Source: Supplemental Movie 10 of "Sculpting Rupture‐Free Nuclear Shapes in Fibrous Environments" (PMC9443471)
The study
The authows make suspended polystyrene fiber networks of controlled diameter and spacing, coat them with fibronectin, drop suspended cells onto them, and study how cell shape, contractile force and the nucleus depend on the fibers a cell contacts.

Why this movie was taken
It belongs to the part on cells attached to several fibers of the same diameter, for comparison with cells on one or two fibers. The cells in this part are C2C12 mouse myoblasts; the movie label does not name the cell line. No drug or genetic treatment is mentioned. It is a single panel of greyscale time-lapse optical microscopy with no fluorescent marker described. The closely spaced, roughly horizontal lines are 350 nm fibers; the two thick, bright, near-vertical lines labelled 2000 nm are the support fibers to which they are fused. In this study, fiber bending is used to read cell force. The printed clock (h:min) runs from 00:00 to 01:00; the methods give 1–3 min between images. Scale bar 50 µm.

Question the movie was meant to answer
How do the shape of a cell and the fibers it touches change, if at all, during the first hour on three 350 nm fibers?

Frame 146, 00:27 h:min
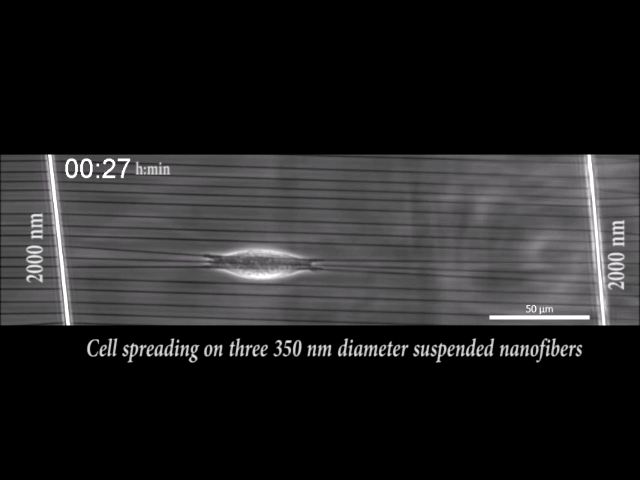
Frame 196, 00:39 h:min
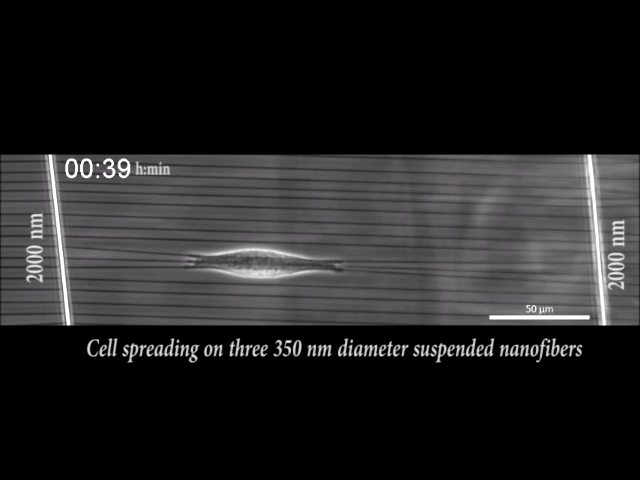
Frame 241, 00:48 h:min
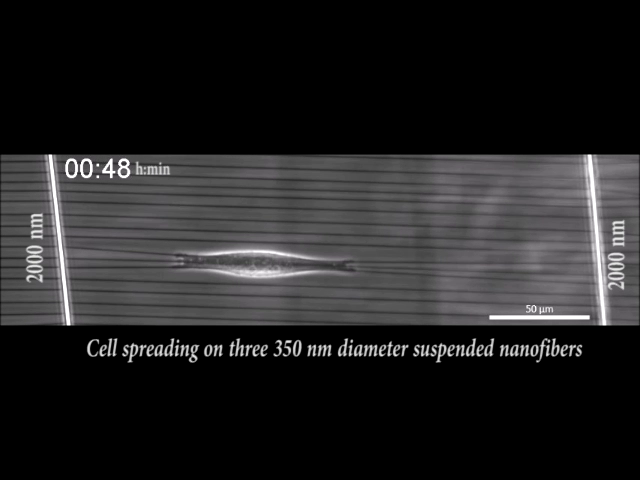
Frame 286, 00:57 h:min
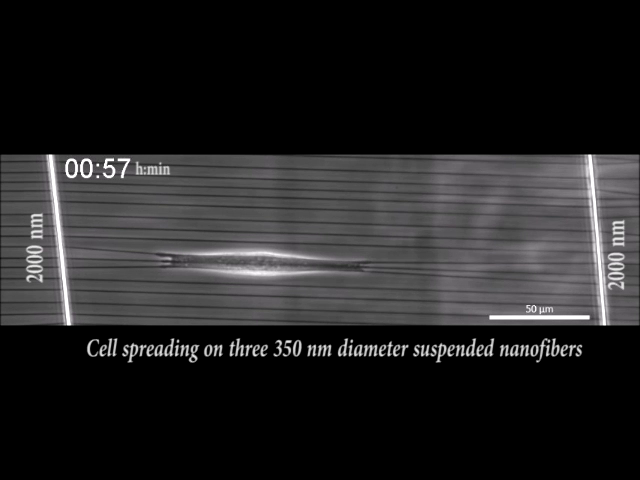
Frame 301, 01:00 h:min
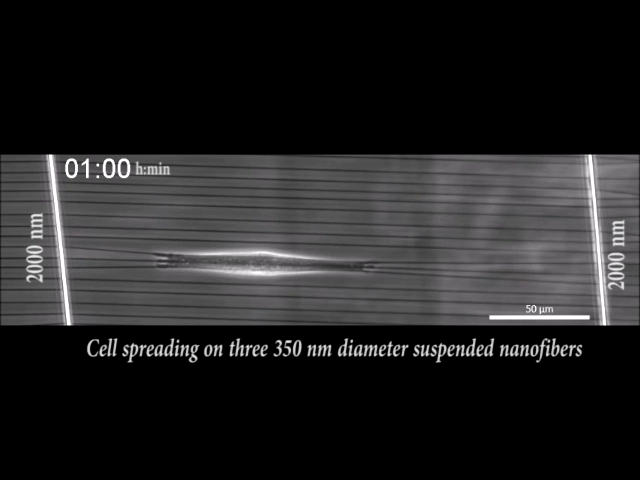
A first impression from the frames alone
The pinch is held at constant displacement while the fiber ends become stiffer, so the bending plateau probably hides a rising force. From about 27 min the cell keeps its outer fibers at nearly fixed spacing at the tips, while both tips keep advancing toward the fused supports. By eye, the free fiber beyond the near end shortens from roughly 70 to 46 µm, and beyond the far end from roughly 140 to 110 µm. For a taut string, transverse force scales as deflection over free length, so constant deflection implies about 1.5 times more force at the near end and 1.25 times more at the far end. For bending-dominated fibers the rise would be larger. The cell may therefore regulate fiber position or gap rather than force, or crowded arm cytoplasm may stop further closure while contractility rises. A flat displacement curve would be misread as a steady force.

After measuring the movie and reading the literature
Steady fiber pinch can hide rising pull
In one spreading muscle precursor cell, the gap between its outer fibers at the advancing tips changes little after about half an hour while the fibers meet at a steeper angle, which suggests, if fiber tension is constant, that its sideways pull rises by about a quarter, in line with the rising force curve the authors publish for cells on two fibers.

First, what is missing: fiber tension was not measured, this movie has no contractility inhibitor, and there is no second three-fiber cell. The rise in force is therefore an inference from fiber shape in 1 of 1 cell.

A myoblast that lands on three thin suspended fibers draws the outer two together as it stretches. The first reader noticed that from about 27 min the pinch seems to stop while the tips keep advancing, and argued that a steady displacement nearer a fixed anchor means a growing pull.

The observation holds. From 27 to 60 min the free fiber shortened from 70 to 46 um at the near end and from 138 to 112 um at the far end. The gap between outer fibers at the tips changed little: 5.8 to 6.5 um near, 4.8 to 4.9 um far. The fibers became steeper: their convergence angle rose 31% near and 19% far, with errors near 1%, while near-side neighbours stayed flat.

The force reading is partly right. A taut string fits better than pure bending, clearly for one outer fiber and modestly for the other. At constant tension the total sideways pull rises about 1.26-fold: 1.5-fold at the near tip, as predicted, but only 1.09-fold at the far tip. The rise is not smooth. Over a third of it falls between 51 and 54 min, where the image also changes more than usual; before that the total had risen 1.14-fold. The far end was level or falling from 36 to 51 min, and gaps at fixed columns were flat for part of the hour.

In Movie 3, 1 of 3 measurable cells on two fibers repeats the near-constant gap with rising angle, 2 of 3 show a rising angle, and 1 of 3 shows none. Regulation of gap or position is thus neither needed nor tested. A packed cell arm that limits closure cannot be excluded.

The paper already has the main point. Its force method fits the whole fiber profile under axial tension with loads at the cell poles, and its curve for 350 nm doublets climbs through the hour without a plateau. The warning about misreading a flat displacement does not apply to it. It shows no force trace for three fibers in the figures and captions read. Two related papers opened use comparable fits; the passages read do not describe this pattern.

Verdict: real, mostly expected mechanics, with rising force already in the source. The difference between ends is a lead from one cell.

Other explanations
1. Active regulation of gap or position. For: small change in tip gap over 33 min. Against: near gap widens 12%, far gap dips and recovers; only 1 of 3 doublet cells holds its gap. About 0.05; untested.
2. Crowded arm or middle fiber limits closure. For: three fibers within 4-6 um and filled-looking arms; gaps at fixed columns are flat for part of the time. Against: they close further overall. No actin or drug data. About 0.25 as a contributor.
3. Constant force. For: far kink is flat or falling after 33 min; 1 of 3 doublet cells shows no rise. Against: summed angle rises 28 mrad with about 1 mrad error; total force would be constant only if tension fell by about a fifth. Anchor gaps stayed constant, but creep along the fiber was not tested. About 0.1.
4. Image artefact. For: more than a third of the rise falls in one interval with a larger image change. Against: neighbours stay flat across it, anchors and supports do not jump, and the sum already rose 15 mrad before it. About 0.05.

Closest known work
PMC9443471 (source, opened) is nearest: same system and method, force rising through the first hour on doublets from full-profile fits. Left as new: only the near-constant tip gap and near/far difference in one three-fiber cell.
PMC7374753 (opened): same lab, finite-element force from fiber deflection over time; lateral protrusions, not tip advance.
PMC12557527 (opened, selected passages): force on suspended hydrogel fibers depends on fiber stiffness and density; stiffness set by fabrication, not by nearing an anchor.
PMC8253861, PMC13383150 (abstracts only): pillar force and limits of displacement readouts. From memory, untested: pillar work arguing that cells hold displacement rather than force; checks found no direct open match.

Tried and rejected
The first tip detector lost the far tip after 39 min, so its later far gaps (down to 3.94 um) are not used; tips were read by eye. The first tracer gave no output and was rewritten. Pure bending was disfavoured, not excluded on residuals alone; its far-end loads are near zero or change sign. The slope table in a check was cut off and was redone with errors in a check. The Movie 3 script failed at its last time point. Withdrawn on checking: that the gap at fixed columns never plateaus; that bending leaves twice the residual for both fibers; that the supplement shows no trace (only captions were read).

